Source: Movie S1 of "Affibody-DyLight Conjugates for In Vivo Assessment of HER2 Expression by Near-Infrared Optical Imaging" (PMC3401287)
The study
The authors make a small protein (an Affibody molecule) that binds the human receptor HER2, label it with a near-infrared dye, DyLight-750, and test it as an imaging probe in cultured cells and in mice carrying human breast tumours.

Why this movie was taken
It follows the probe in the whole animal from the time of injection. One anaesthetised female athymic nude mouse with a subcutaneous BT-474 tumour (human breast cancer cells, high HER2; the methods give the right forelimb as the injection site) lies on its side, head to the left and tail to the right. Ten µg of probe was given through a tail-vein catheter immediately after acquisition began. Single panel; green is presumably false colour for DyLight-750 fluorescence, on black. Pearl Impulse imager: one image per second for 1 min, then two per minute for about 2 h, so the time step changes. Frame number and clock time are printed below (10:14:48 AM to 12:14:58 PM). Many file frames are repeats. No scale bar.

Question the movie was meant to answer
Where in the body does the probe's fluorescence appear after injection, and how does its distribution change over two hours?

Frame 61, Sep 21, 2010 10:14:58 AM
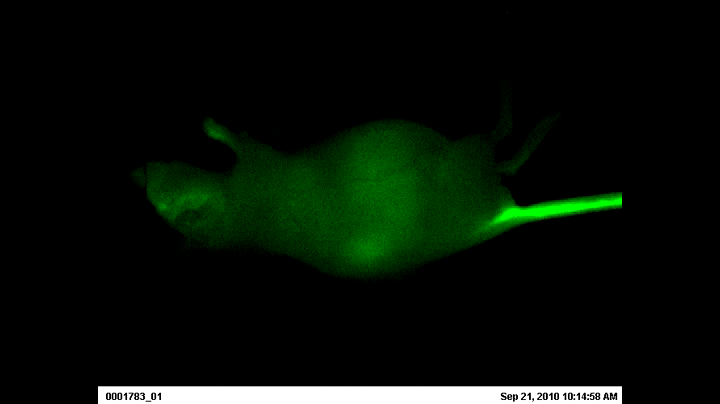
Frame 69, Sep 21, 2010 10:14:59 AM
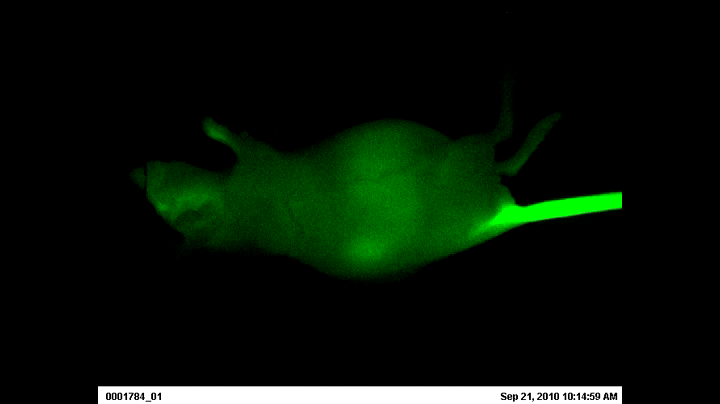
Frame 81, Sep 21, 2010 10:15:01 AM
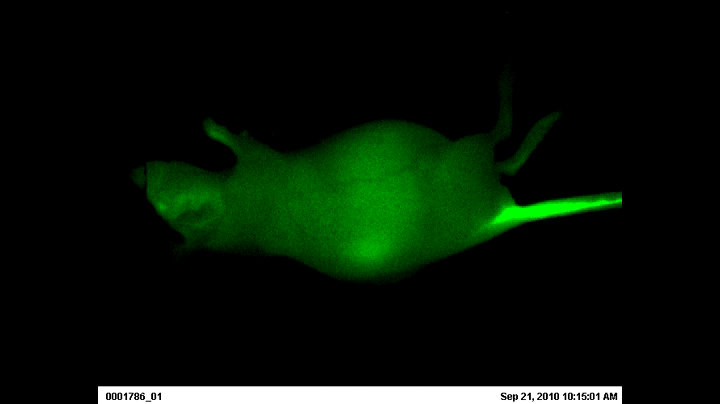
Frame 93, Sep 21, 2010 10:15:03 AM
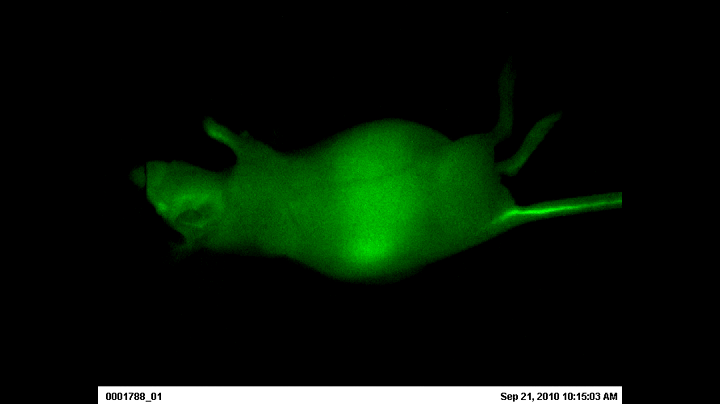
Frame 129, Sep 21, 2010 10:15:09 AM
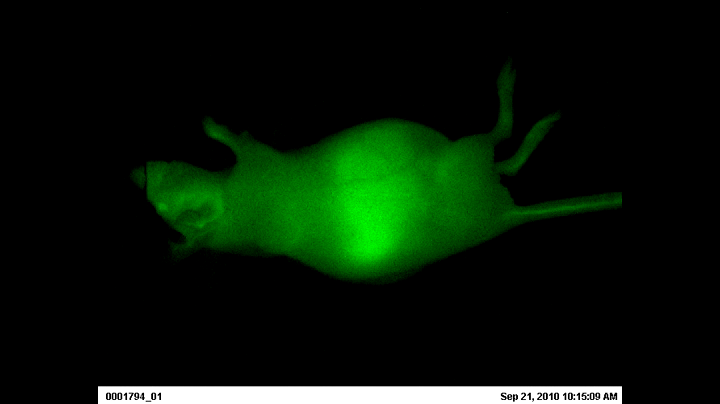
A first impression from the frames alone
The shoulder vessel swings dark-bright-dark, but the flank vein never turns bright. Seen: the shoulder line is dark near 10:14:59, brighter than its surroundings by 10:15:09-10:15:14, merges into a tissue glow after 10:16, and dark lines cross the same place by 10:21. The flank vein is dark early, vanishes by about 10:15:20 without becoming bright, and returns dark from about 10:17:42. Known: blood absorbs some of the light from labelled tissue beneath, so contrast depends on dye in blood versus dye in tissue. Inference: the shoulder vessel fills earlier and carries more dye, as a vein draining a highly perfused or shunting tumour would. A shallower or wider vessel, or weaker glow beneath it, would look similar. It may be a label-free clue to tumour drainage.

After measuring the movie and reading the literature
Shoulder vein fills visibly; flank vein fills unseen
In one mouse, after a dye injection, a vessel over the presumed shoulder tumour turns from a dark line to a bright one while a long flank vessel only fades from view; after background correction the flank vessel fills too, about 3 s later and with about half the signal, and whether the tumour causes that difference is untested.

The claim that it is tumour drainage could not be tested: one mouse, one movie, no opposite side and no tumour-free control.

A superficial vein looks dark while its blood is undyed and the tissue around it glows; it brightens when dyed blood arrives. The first reader saw one vessel over the presumed shoulder tumour pass through both states while a flank vessel merely faded, and inferred that the tumour vessel filled earlier with more dye.

The shoulder reversal is real. One line goes from about 8% darker than its sides at 9-13 s to 14-16% brighter by 25-39 s; 0 of 330 displaced copies match it. The flank line stays near -9% until 19 s, then settles within 1% of its surroundings. The shoulder's return to dark is not established. The bright line disappears between two frames in which the animal moved, the dark line near 10:20 is about as weak as path-to-path scatter, and then the display clips. Later dark lines are clear but may be another vessel.

The flank vein also fills. With its early shadow removed, 2 of 2 main vessels show emission far above displaced paths (0 of 32 and 0 of 12). The shoulder curve, delayed about 2.5 s and halved, fits the flank curve with r=0.99; half-filling differs by about 3 s (1.8-4.5). The flank looks blank because emission nearly equals the light it blocks from a brighter background.

So 'fills earlier' is supported in this animal. 'Carries more dye' is unresolved. Against my ordinary reading, emission per unit shadow is about 2.5 times higher at the shoulder, the lag behind local tissue is shorter (8.9 v 12.2 s), and its emission falls by 60 s while the flank's does not. A fast tumour circuit would predict the first two. Against the tumour reading, tissue beside the shoulder vessel shows no early flush, though this is weak because local tissue half-times nearly agree. Plasma should be nearly uniform by 35-60 s given a half-life near 37 min (inference), so depth and the place of the background light are likelier causes of the amplitude. A shorter normal path could give the delay.

The passages and figures opened show no single vessel in the first minute. The nearest paper, PMC2778127, separates organs by dye arrival in tumour-bearing nude mice; blood absorption is known. What remains is one tidy example: a vein can fill without ever looking bright. Both vessels' reversal and fading are seen; optics, path length and tumour flow as causes are untested.

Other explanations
1. Vein draining a highly perfused or shunting tumour (about 15%). FOR: over the presumed tumour; fills 3 s earlier; shorter tissue-to-vein lag; 2.5-fold emission per shadow. AGAINST: no early flush in tissue: at 10 s tumour-side boxes have 26-32% of their 1 min signal v 32-48% in 6 other body boxes (neck, thorax, hip, belly, kidney, liver), overlapping at 32%. A continuing tumour rise lowers such fractions, and with 35-50 s normalisation shoulder and flank tissue t50 nearly agree (12.4 v 11.9 s), so this is weak evidence. By 35-60 s recirculated plasma should be similar in all veins given a half-life near 37 min (inference), which points to optics for the amplitude.
2. Shorter normal path from a shoulder vein: part of the best explanation; predicted delay not measured.
3. Dye held in or around the vessel wall in tumour (about 8%): would raise emission; fading by 60 s speaks against lasting retention.
4. Artery (<5%): stays dark about 9 s after local tissue reaches half signal.
5. Motion or compression (<3% for dark-to-bright, lines coincide). For loss of the bright line, repositioning is a serious confounder.

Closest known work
Nearest: PMC2778127 (passages opened). Whole-body first pass of a NIR dye in tumour-bearing nude mice, regions separated by arrival time (heart/lung 1.2 s, brain and limbs 2.5 s, kidney 4.5 s). Same: arrival kinetics in one planar view. Left as new: a superficial vein that reverses contrast and a second whose filling is hidden by its own shadow, in one mouse.
PMC10344470 (passages opened): ICG in tumour xenografts with input and transit-time model; tissue ratios, no draining vein.
PMC5862886 (passages opened): flow front in mouse brain vessels and tumour vessels in NIR-II; no reversal in passages read.
PMC2397521 (passages opened): perfusion-dye retention and tumour vascularity; not first-pass veins.
PMC7682524 (passages opened): blood absorbs NIR, so retinal vessels look dark.
PMC7416385 (search abstract only): artery-to-vein transit by ICG in human malformations.

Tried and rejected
Forepaw, muzzle and tail boxes missed the animal; unused. Whole-body scan gave 6 dark-to-bright patches: 1 the shoulder line, 2 stretches of the flank vein, 2 at the tail base beside injection glare, 1 small neck fragment. Flank flow direction: half-filling in quarters 25.3, 24.0, 23.0, 25.0 s has no consistent order. A third hip line brightens weakly (-6% to -2.7%, emission about 5-8 counts) but may be a groove. Contrast after 10:21 is limited by clipping. Literature searches for this reversal found none; open-access titles and abstracts only.

